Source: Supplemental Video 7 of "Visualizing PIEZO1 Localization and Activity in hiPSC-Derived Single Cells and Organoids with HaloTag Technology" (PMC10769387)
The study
The authors fused a HaloTag to both endogenous copies of PIEZO1, a mechanically activated ion channel, in human induced pluripotent stem cells (WTC-11), differentiated them into several cell types, and imaged the channel with fluorescent HaloTag ligands.

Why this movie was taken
To follow the signal at one stationary punctum in a live endothelial cell labelled with JF646-BAPTA, a ligand that is brighter when it binds calcium near the channel. Left: TIRF image in greyscale; the green dot is the trajectory centroid and the green box the 3x3 pixel region measured. Right: intensity of that region (camera units) against time (s), drawn as the movie plays. Acquired probably at 200 fps; clock 0.00 to 9.98 s; scale bar 300 nm. Treatment is unsure: the printed caption for Video 7 does not match these frames; the cell is probably untreated or given DMSO vehicle, but may be the one given 2 µM Yoda1, a PIEZO1 agonist (Video 8).

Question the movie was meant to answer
How does the fluorescence at a single stationary PIEZO1 punctum behave over time?

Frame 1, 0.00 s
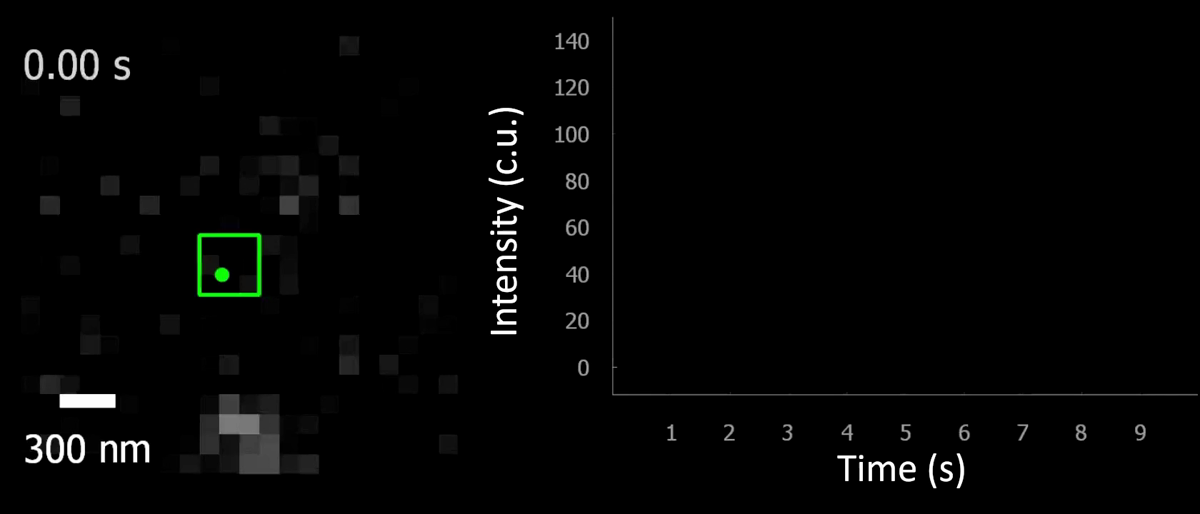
PIEZO1 is a trimeric, mechanically gated cation channel whose curved blades are thought to flatten as membrane tension rises, opening a central pore. In endothelium, it turns forces such as shear stress and cell-generated traction into calcium entry. Here every PIEZO1 subunit should carry a HaloTag, so one channel can hold up to three JF646-BAPTA molecules if labelling is complete. Calcium flowing through an open pore makes a steep local cloud that collapses within milliseconds or less of closure. A dye held on the channel should brighten with opening and dim after closure, over roughly 10-30 ms, as it releases its calcium; on Orai1 channels it then still keeps a fifth to a half of its full brightness [PMC13192893]. The experiment asks whether one channel site, staying put in the membrane, shows such switching over ten seconds.

At the start, the tracked site is almost dark: the measured region is barely distinguishable from scattered camera noise, and its trace has not begun. A closed or inactivated PIEZO1 with calcium-free dye could look this dim, but so could a dye in a dark photophysical state, which on Orai1 falls fully to background. A second spot roughly 0.9 µm away is clearly brighter, probably another PIEZO1 punctum with calcium-bound dye, although more dyes or channels there could also explain it. One frame cannot distinguish these.

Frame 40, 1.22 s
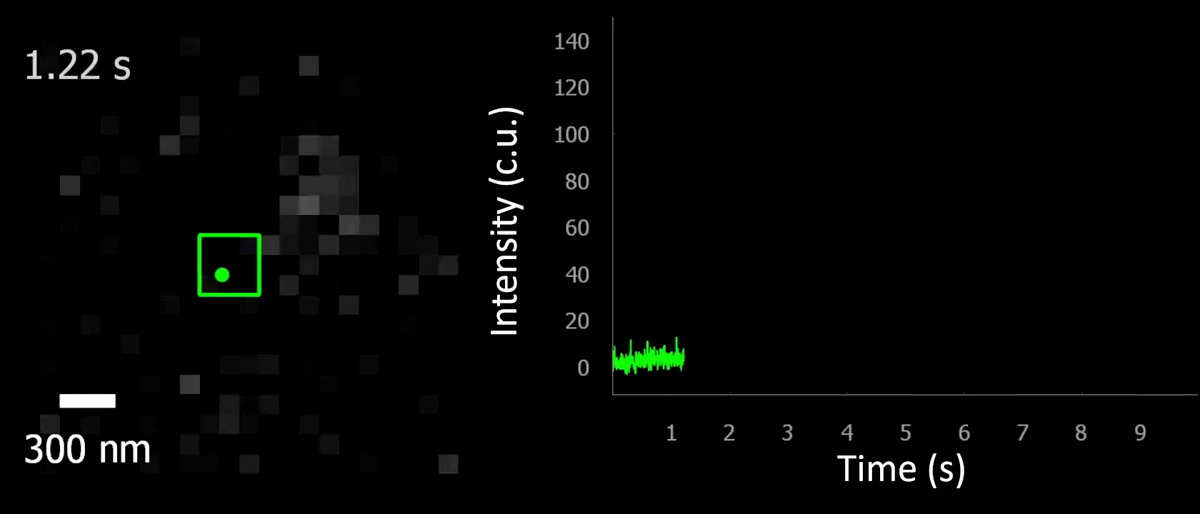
The tracked PIEZO1 site stays silent for its first 1.2 s. Its trace flickers around a few camera units, with isolated spikes to about 12 but no sustained step. The channel may be closed or inactivated, leaving its BAPTA dyes mostly calcium-free, or the dyes may be in a dark state. Openings too brief or weak to rise above this noise could also go unseen, so the stretch mainly sets a baseline for judging later events.

The surrounding signal does change. The brighter neighbour seen at the start flickers down to about a quarter of its brightness within 0.3 s, then persists as a faint spot: its channels may have closed, or some of its dyes may have gone dark, but it has not vanished. Another signal, roughly 0.6 µm from the tracked site, brightens about twofold from 0.5 s as an uneven, shifting patch, probably one or more mobile PIEZO1 puncta with fluctuating dye brightness. The tracked site's baseline rises with it by only 2-3 units, as expected of stray light spilling over, so no large calcium rise is shared across this membrane.

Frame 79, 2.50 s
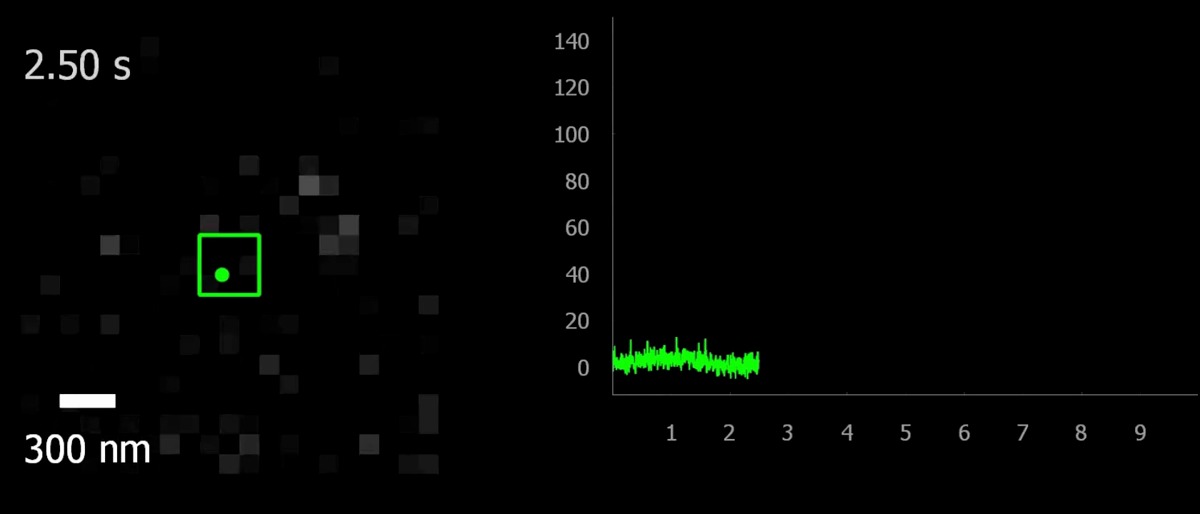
The tracked PIEZO1 site remains silent through 2.5 s: its trace adds only isolated spikes near 12 units, so a closed or inactivated channel and a dark dye remain equally possible. The baseline sags from about 4-5 units to about 1 between roughly 1.4 and 2 s. That slow, small drift does not look like gating, which should give steps complete within tens of milliseconds. It follows the neighbour 0.6 µm away, which dims to about a third over the same period, so the tracked site was mostly losing stray light; a slight fall in resting calcium cannot be excluded.

That neighbour keeps fluctuating: it is clear at 1.45 s, weaker at 1.64 s, visible again at 2.08 s and sparse by 2.5 s. At 1.84 s a brighter spot appears about 0.8 µm from the tracked site, absent at 1.80 s and gone by 1.87 s. It could be a separate channel briefly brightening, a dye blinking on, or a mobile PIEZO1 punctum passing through. The fainter neighbour seen since the start also persists. The tracked site does not respond to any of them, so these signals remain local.

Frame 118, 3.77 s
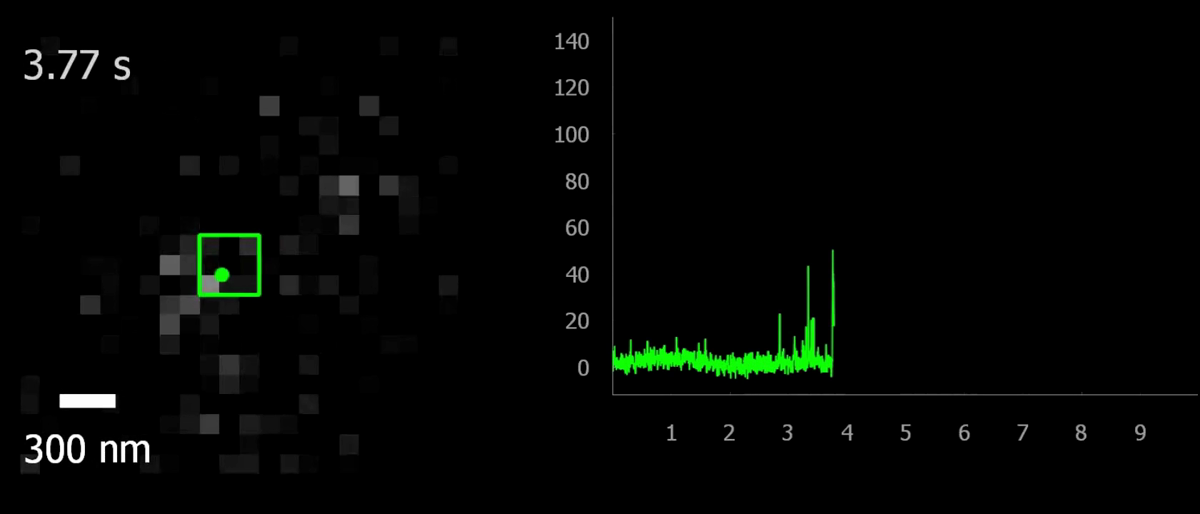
The measured region breaks its silence with brief flickers, but their source may not be the tracked PIEZO1 channel. The trace jumps to about 23 units near 2.85 s, clusters between about 3.25 and 3.45 s with a peak near 44, returns to baseline by 3.54 s, and reaches about 50 at 3.77 s. A channel opening briefly and loading its BAPTA dyes with calcium could do this. Yet each burst collapses to baseline within about 20 ms, while dye on Orai1 channels loses its calcium with a time constant of 10-30 ms and keeps some glow [PMC13192893]. So abrupt, complete drops fit dye blinking, or a fast-moving punctum, at least as well. Nothing here shows what triggered them.

At 3.34, 3.41 and 3.77 s the glow is centred about 160-190 nm from the trajectory centroid, always on the same side, and is broad, about 370 nm across. The box therefore catches only its flank, probably spill from a close or passing neighbour, perhaps holding several channels.

The patch 0.6 µm away is weak during the 3.34 s burst but strong at 3.54 s, when the region is dark. The two therefore fluctuate independently, arguing against a cell-wide calcium rise.

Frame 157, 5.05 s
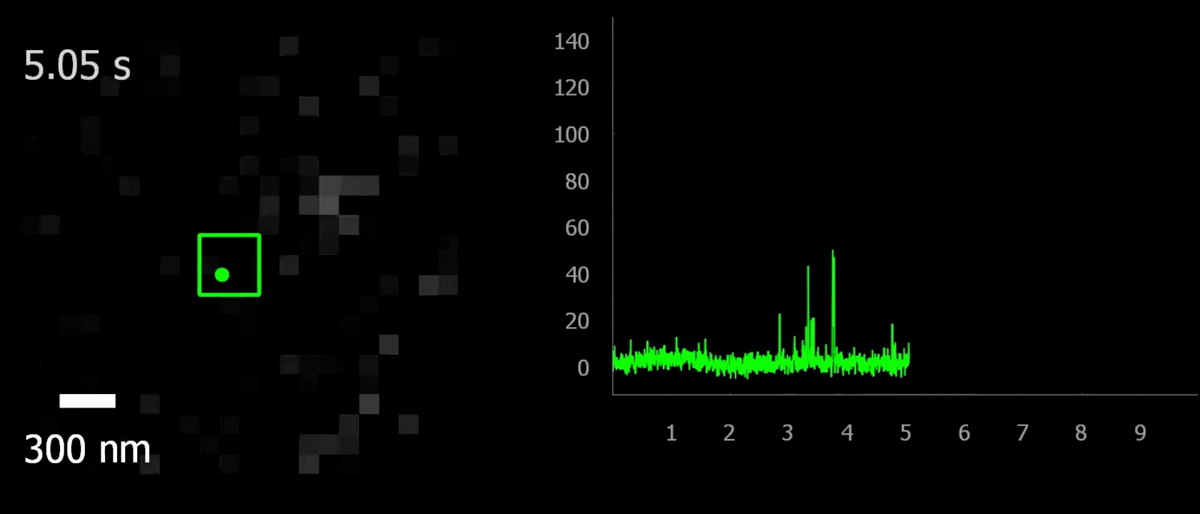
The tracked PIEZO1 site falls quiet again after its burst. The 3.77 s event ends as a narrow pair of readings near 50 and 47 units and is back at baseline by 3.81 s, with no raised tail. For nearly a second, the channel is closed or inactivated, or its dyes are dark. One brief spike to about 18 units near 4.8 s follows; it exceeds the early noise but is too small and isolated to call an opening confidently.

The glow beside the box has also gone by 3.81 s, with no comparable spot nearby. Its source therefore dimmed or moved well away, so gating, blinking and a passing punctum all remain possible.

The neighbour about 0.6 µm away remains visible but uneven throughout. The faint spot present since the start now shifts: between about 4.0 and 4.6 s it moves some 0.3-0.4 µm sideways, ending about 0.9 µm from the tracked site and brighter. This is probably one mobile PIEZO1 punctum travelling in the membrane, although one site fading as another lights up could look similar. Because the tracked site stays dark beside both, these signals still look local rather than driven by a shared calcium rise.

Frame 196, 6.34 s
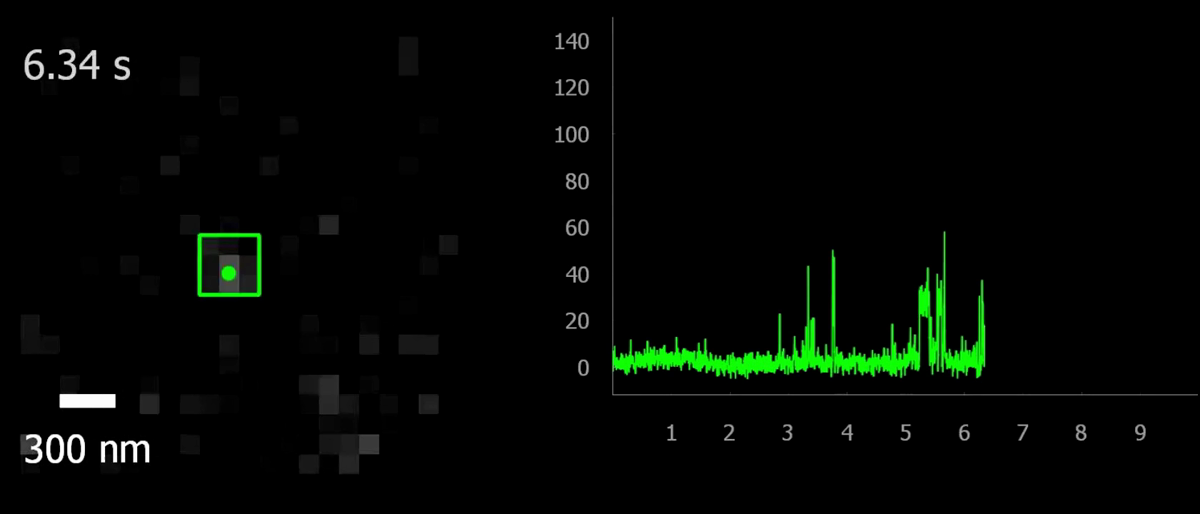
The tracked PIEZO1 site now becomes active in clusters, with its first sustained event. Its trace jumps abruptly to about 33 units at 5.22 s, holds mostly at 22-35 for roughly 150 ms, pauses near 20, then returns to baseline by 5.48 s. A flickering burst follows at about 5.55-5.67 s, peaking near 58, then about half a second of quiet, and another burst begins near 6.25 s. A plateau with sharp edges fits a channel dwelling open, with calcium held on its dyes, then closing. However, the dark level is near 2 units, under a tenth of the plateau, where calcium-free dye on a closed channel should keep at least about a fifth [PMC13192893]. Blinking of one dye on a channel explains that darkness more simply, unless background subtraction removed a steady glow.

The glow from 5.25 to 5.61 s lies inside the box, on average within 20 nm of the centroid and about 200 nm wide. It is narrower and better centred than the 3.34 and 3.77 s glow, so those earlier flickers probably came from a different, nearby source.

The neighbour 0.6 µm away is strong at 5.71 s, goes dark by 5.87 s, returns briefly near 6.1 s and is gone by 6.2 s, before this site lights again. The mobile spot, about 0.95 µm away, stays lit. Each still fluctuates independently.

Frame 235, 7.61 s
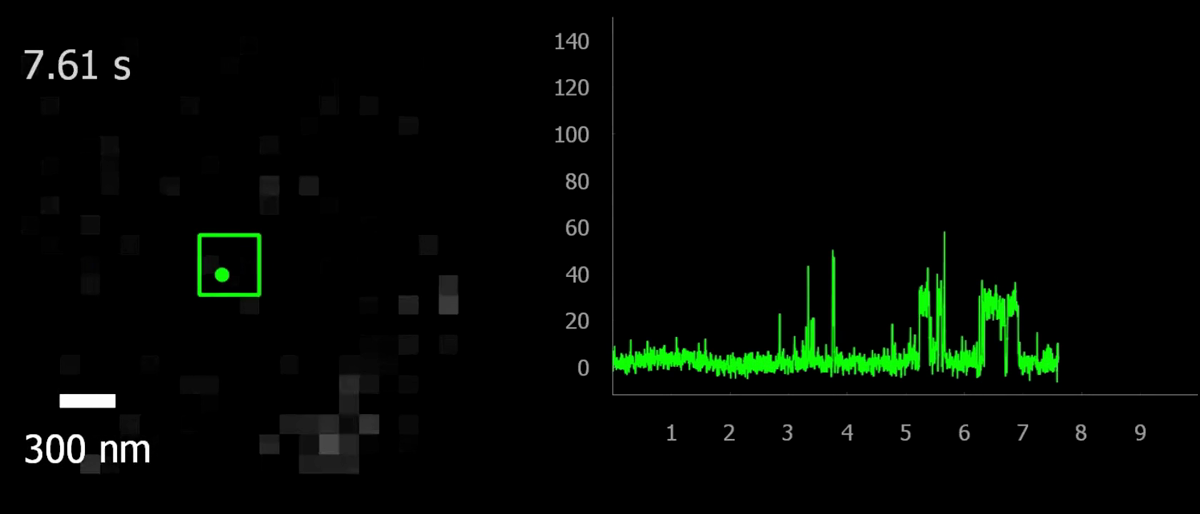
The tracked PIEZO1 site enters its longest bright period yet, then shuts off. After flickering on near 6.25-6.3 s, its signal holds mostly at 22-35 units for about 0.6 s. Partial dips precede a brief, full drop near 6.7 s; the signal then recovers and falls abruptly to baseline at about 6.93 s. This could be a channel dwelling open, closing momentarily, reopening and closing. The level matches the 5.25 s plateau, so probably the same set of dyes is reporting; if calcium saturates them, brightness reports open or closed, not current. One blinking dye gives the same all-or-none steps to darkness, and on Orai1 channels JF646-BAPTA stays bright for around 0.2 to 1 s between blinks [PMC13192893], which covers this dwell.

In patch-clamp work, PIEZO1 inactivated with a time constant near 17 ms, and Yoda1 slowed this [PMC4456433]. As an opening this dwell would therefore be long, but treatment cannot be inferred.

The trajectory follows the spot only during this bright period, and its position scatters by about 20-25 nm, no more than expected for locating so dim a spot, so the punctum is stationary. The neighbour 0.6 µm away has been dark since about 6.2 s; the other, mobile one, now roughly 1 µm away, persists unevenly through both states.

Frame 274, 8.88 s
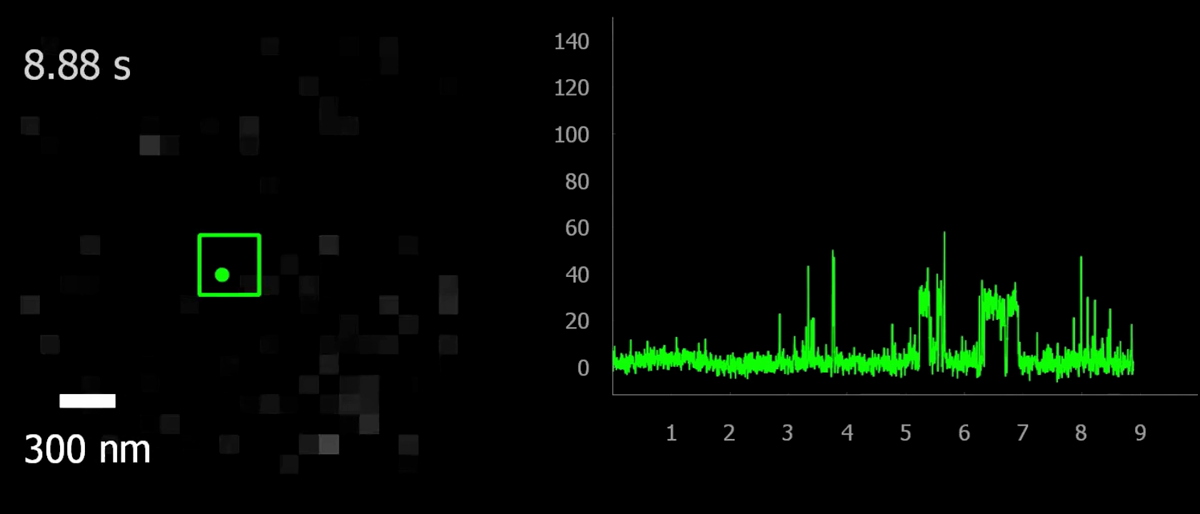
The tracked PIEZO1 site shifts from sustained activity to brief flickers. After nearly a second of quiet, its trace spikes to about 21 units near 7.87 s and 47 near 8.0 s. Peaks of about 30, 29, 25 and 18 follow by 8.87 s, each returning to baseline almost at once. This fits a channel visiting the open state only for milliseconds, or a dye blinking on briefly; the collapse, within about 20 ms, is fast for calcium leaving the dye. If a bright event fills only part of a camera exposure, its peak is diluted, so the falling heights need not mean weaker calcium flow.

At 8.23 s, during one of the peaks near 29 units, a clear spot sits inside the box about 30 nm from the centroid, so at least that flicker comes from the stationary site that made the plateaus. The 47-unit spike falls between displayed images, so its source is unplaced. It exceeds the 22-35 plateau, as did the bursts near 50 and 58. One dye with a fixed bright level would not easily explain both, so extra dyes, a second channel or a punctum crossing the box may contribute.

The mobile neighbour, about 1 µm away, stays patchy without tracking the spikes.

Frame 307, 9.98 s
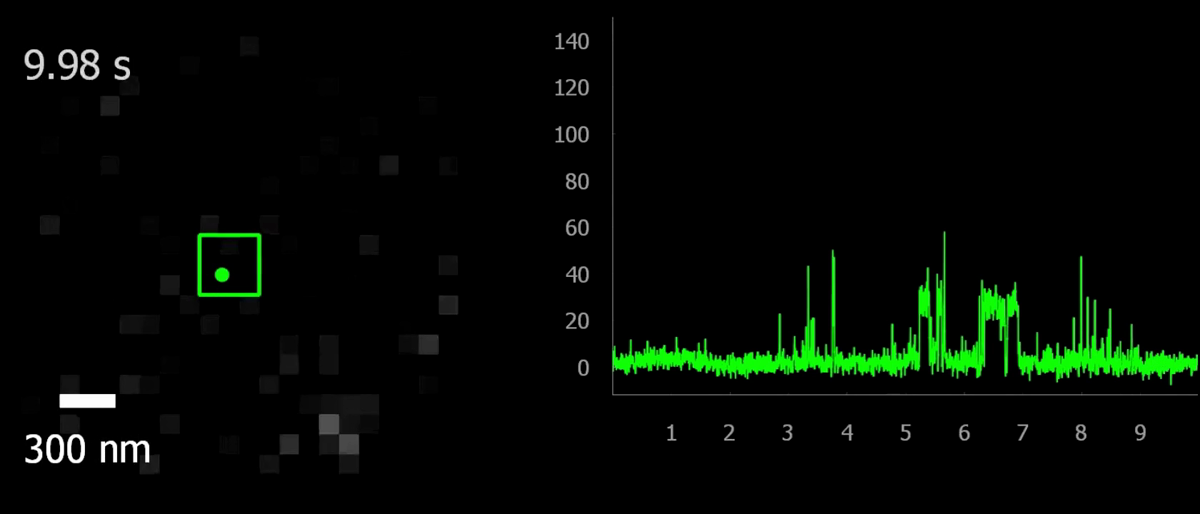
The tracked PIEZO1 site ends the recording silent. After the 18-unit flicker at about 8.87 s, its trace stays near baseline, with no step or spike of comparable size. The baseline also becomes smoother than it was from about 7.5 to 8.9 s, so some small excursions in that stretch were probably brief openings or dye flickers too short to resolve, and these have now stopped too. The channel may be closed or inactivated, or its dyes dark. They could also have bleached, but earlier silences of a second or more ended in renewed activity, so this one does not show permanent loss.

The neighbour, about 1 µm away, stays lit but uneven throughout, so the silence is local.

Over ten seconds, the site was bright for roughly a tenth of the time, switching between long silence, isolated flickers and plateaus lasting up to 0.6 s. Intermittent gating could give this pattern, but the near-complete darkness between events and their abrupt edges match dye blinking described on Orai1 channels [PMC13192893] at least as well. Telling them apart would require a calcium-insensitive dye, calcium removal or control of membrane voltage.

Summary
PIEZO1 is a trimeric channel that opens under membrane tension and lets calcium into endothelial cells. JF646-BAPTA held on each tagged subunit should brighten in the calcium cloud at an open pore and dim over tens of milliseconds after closure. Here the tracked site stayed near baseline until about 2.8 s. Flickers of about 23, 44 and 50 camera units followed between 2.85 and 3.77 s, but the glow at 3.34 and 3.77 s was broad and centred 160-190 nm away, so it probably came from a nearby source. After another largely quiet stretch the site itself reached a 22-35 unit plateau for roughly 150 ms from 5.22 s, then flickered to about 58 near 5.65 s. Its longest bright period ran from about 6.3 to 6.93 s at the same level, with one brief full drop. Isolated spikes followed from 7.87 to 8.87 s, and the site ended silent. Neighbouring signals fluctuated separately, which argues against a shared calcium rise. Channel gating could produce these steps, but so could dye blinking, which explains the near-complete darkness between them more simply.

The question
The fluorescence at this stationary punctum is intermittent. It switches abruptly between a dark baseline and bright states lasting from milliseconds to about 0.6 s, and is bright for roughly a tenth of the ten seconds. The movie shows this behaviour clearly: the trace to 2.50 s gives the silent baseline, 5.05 s the first flickers, 7.61 s both plateaus and 9.98 s the full record. Spots inside the box at 5.25, 5.54, 5.61, 6.34-6.93 and 8.23 s, scattered by only about 20-25 nm during the long plateau, support a single stationary source. The movie does not settle whether these are channel openings. The silent level is under a tenth of the plateau and falls are complete within about 20-35 ms, whereas calcium-free dye should keep at least about a fifth of its light and lose calcium with a time constant of 10-30 ms. Work on Orai1 channels uses these criteria to recognise blinking, and applies the darkness criterion to published PIEZO1 signals too [PMC13192893]. In a companion recording, a knockout cell shows about 9 puncta, a basal cell about 120 and a Yoda1 cell about 350, so the spots do depend on PIEZO1 and probably on its activity. That does not identify single openings at one site.

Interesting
1. Activity is clustered: long silences separate groups of flickers and plateaus. PIEZO1 might switch between quiet and active modes, perhaps as local tension changes, but JF646-BAPTA blinking also has short and long dark states. Confidence is low from one site. Dwell times across many puncta, with a calcium-insensitive ligand, GsMTx-4 or altered traction, would test it.

2. The brief peaks at 44-58 units exceed the plateaus at 22-35. Those at 44 and 50 came from the broad, displaced glow, so a second source explains them best. The 58 and 47 unit peaks fall between displayed images and remain unplaced; extra lit dyes or a second channel could account for them. Locating each spike's centre in the full 200 fps data would help.

3. Two separate neighbours surround the site. One, about 0.6 µm away, was active from the start, went dark by about 6.2 s and stayed dark. The other was faint from 0.3 to 4 s, shifted 0.3-0.4 µm sideways between 4.0 and 4.6 s, then stayed lit about 1 µm away. It is probably a mobile PIEZO1 punctum beside a stationary one, though sites lighting in turn could look similar. Tracking with a calcium-insensitive ligand would separate them.

